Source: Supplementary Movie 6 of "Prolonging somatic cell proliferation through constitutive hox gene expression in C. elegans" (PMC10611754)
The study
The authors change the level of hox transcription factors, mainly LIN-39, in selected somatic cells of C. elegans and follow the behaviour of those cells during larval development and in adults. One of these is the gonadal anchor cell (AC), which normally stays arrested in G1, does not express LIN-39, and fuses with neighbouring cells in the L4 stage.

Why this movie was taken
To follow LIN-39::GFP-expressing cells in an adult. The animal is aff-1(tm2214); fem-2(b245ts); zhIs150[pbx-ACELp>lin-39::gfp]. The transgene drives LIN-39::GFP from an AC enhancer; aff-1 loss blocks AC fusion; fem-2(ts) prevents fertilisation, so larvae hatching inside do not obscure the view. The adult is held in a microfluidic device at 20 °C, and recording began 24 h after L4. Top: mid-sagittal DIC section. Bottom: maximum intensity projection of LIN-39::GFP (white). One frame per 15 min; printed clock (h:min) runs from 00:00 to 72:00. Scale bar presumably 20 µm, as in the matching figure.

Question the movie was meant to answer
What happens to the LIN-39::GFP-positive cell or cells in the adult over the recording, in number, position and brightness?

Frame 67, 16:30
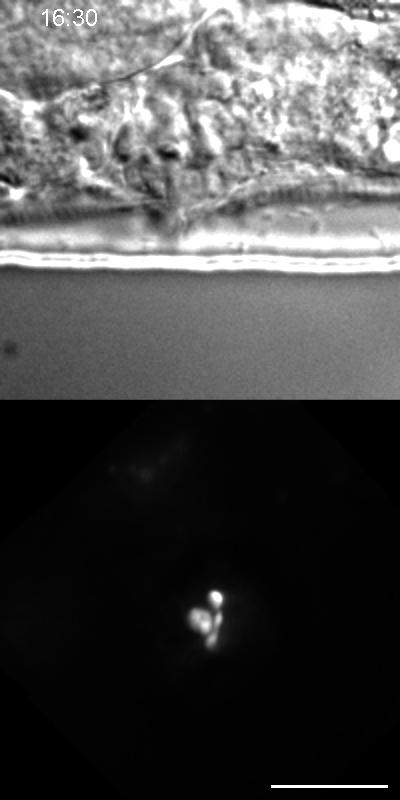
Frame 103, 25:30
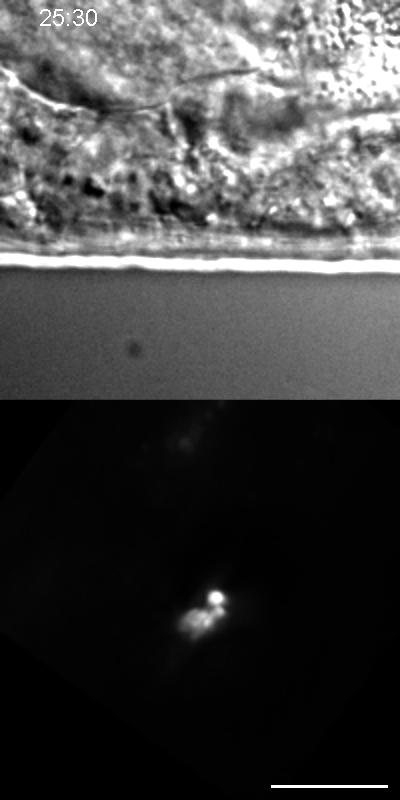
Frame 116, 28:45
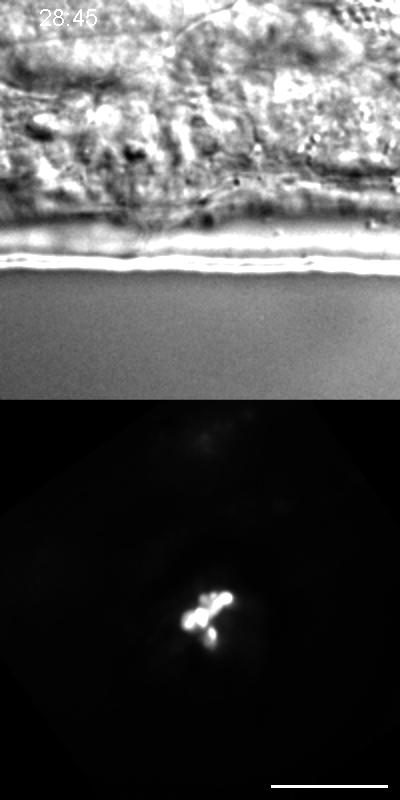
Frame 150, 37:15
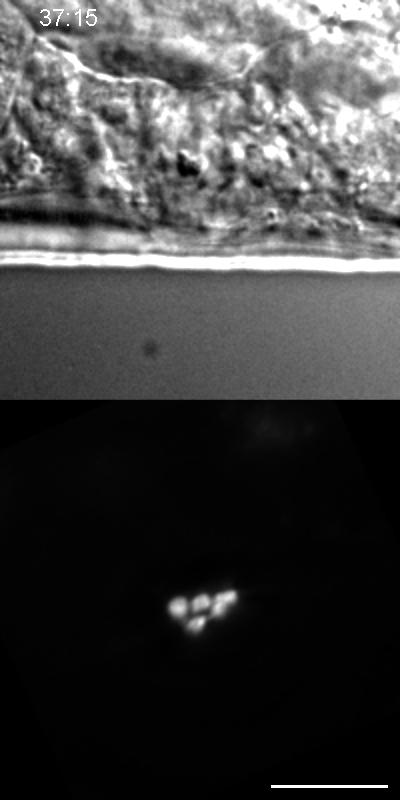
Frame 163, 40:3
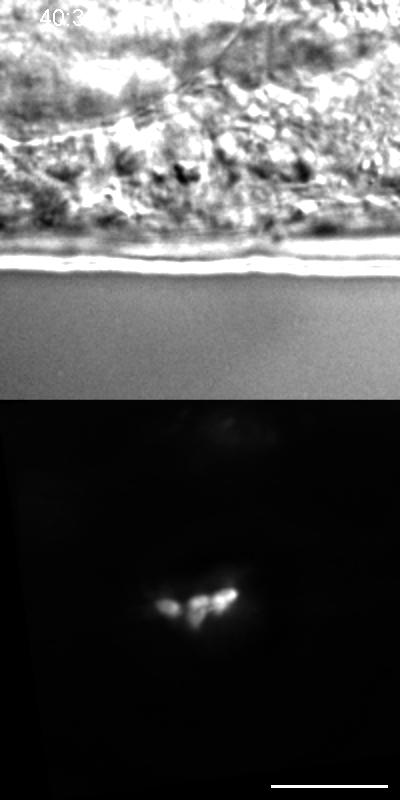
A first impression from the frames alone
Mitosis without clear nuclear doubling, with small extra bodies. About four or five bodies enter, about six or seven appear at 27:00, some small and faint, and about five main nuclei persist from 30:15. A clean division of all nuclei should give about eight to ten. Possible causes are multipolar spindles, chromosomes regrouping into shared nuclei, micronuclei, mitotic slippage, or simple overlap in projection. If real, adult AC-derived cells become polyploid or aneuploid instead of multiplying.

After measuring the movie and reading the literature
Adult worm nuclei divide together, doubling unclear
In one adult worm, nuclei forced to keep an early developmental gene on lost and regained their nuclear label together, as in cell division, with small extra bodies afterwards, but the flattened movie cannot show whether their number failed to double.

No z-stack, DNA, spindle or membrane marker exists for this movie, so the central claim, mitosis without doubling, cannot be tested here. What follows rests on one event in one adult.

The anchor cell (AC) normally never divides. Here LIN-39::GFP is forced on in it and AFF-1 is removed to prevent fusion. At 26:15-26:45 (frames 106-108) the nuclear label leaves all resolvable nuclei and spreads; at 27:00 it is back in bright bodies arranged differently. Blurred frames match it in area and low sharpness, and its convex outline is not distinctive. Other measures separate it: label at 107-108 is more even than in any other frame from 51 on, the halo is smaller than in blurred frames, and this is the only run longer than one frame in 289. Open mitosis is the likeliest reading (about 0.9).

Small bodies follow at frames 109-117. I see 4-5 bodies before, about 6-7 just after, and about 5-7 later. Automatic counts rise only from 3.2 to 4.0-4.5, but saturation and overlap make these lower bounds. The authors' arrowheads cut both ways: 3 to 4 across the event, argues against doubling; 3 to 7 by 44:45 allows it. I find no second sustained dispersal that would explain the later rise, so some nuclei were probably already there at 27:45 and later spread apart.

Movie S4 gives a partial, contested repeat. Its first division makes two equal nuclei. Its second takes two separate nuclei through one dispersed frame to three unequal bodies, 142:62:27 in signal. That frame may be partly blurred, and the authors mark four nuclei. Dispersal lasts two to three frames in the adult against one in each of the two S4 cases, too few to generalise. Movie S5 is untestable.

Joint timing would fit a shared cytoplasm or sister cells in step; neither is tested. Abnormal segregation (0.4) and hidden normal doubling (0.4) are equally likely; polyploidy and aneuploidy remain untested.

The paper reports AC division in adults and plots this movie in Fig. 5B; passages I searched do not discuss synchrony, unequal nuclei or ploidy. Abnormal nuclear divisions and clusters of small nuclei are known from worm muscle forced into mitosis. At most this is a new case of a known kind. A z-stack every 1-2 min with histone and membrane markers would decide.

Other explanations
1. Normal synchronous division with doubling hidden by overlap: about 0.4. For: lobed right-hand group, saturation, authors' 3 early and 7 at 44:45. Against: authors' own count is only 4 at 27:45, one hour after the event, and no frame resolves eight to ten nuclei in the following 45 h.
2. Only some nuclei divided: about 0.1. For: 4-5 to 6-7 fits. Against: label leaves every resolvable body; overlap could hide one that kept it.
3. Mitotic slippage (a subtype of abnormal mitosis, about 0.05 of the 0.4): small gain in number; against, new layout and extra bodies at 109.
4. Blur or movement: about 0.05. For: areas and sharpness overlap with blurred frames. Against: CV, halo, persistence, changed layout.
5. Dying cells with fragments: about 0.03. Against: nuclei persist and stay bright for 45 h.

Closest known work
Nearest: PMC10611754 (source, opened): same event, counted as AC division. Left as new: joint timing, extra small bodies and a count that may not double, in one animal.
PMC3213155 (opened): forced Cyclin E/CDK-2 in differentiated C. elegans muscle causes abnormal nuclear divisions and clusters of small nuclei. Same kind of outcome; differs in cell type, driver, larval stage, and has DNA markers.
PMC9129049 (opened by keyword): endomitosis making mono- or binucleate polyploid intestinal cells; a normal programme.
PMC7117773, PMC10691804, PMC7815685 (opened by keyword): AC proliferation; no hit describing multinucleate, polyploid or aneuploid ACs.
PMC6721694, PMC2719800, PMC9957731 (not opened, abstract openings only): multipolar or restitution mitosis in cancer cells.

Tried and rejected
Peak counting at three settings undercounts. Threshold components cannot separate nuclei, so no before/after volumes. DIC does not resolve the nuclei. GFP sum is not a DNA measure; it is saturated protein signal (262 -> 217, 215, 206 -> 292 thousand units). Area, solidity and Laplacian sharpness do not separate dispersal from blur. Search for a second sustained dispersal: none. The CV test is weak on the known S4 mitosis at frame 28. S5 also has a brief larval dimming at frames 27-30 that I did not explain. My first version called the dispersed outline distinctively convex and gave wrong areas for the first S4 division; both are corrected here.

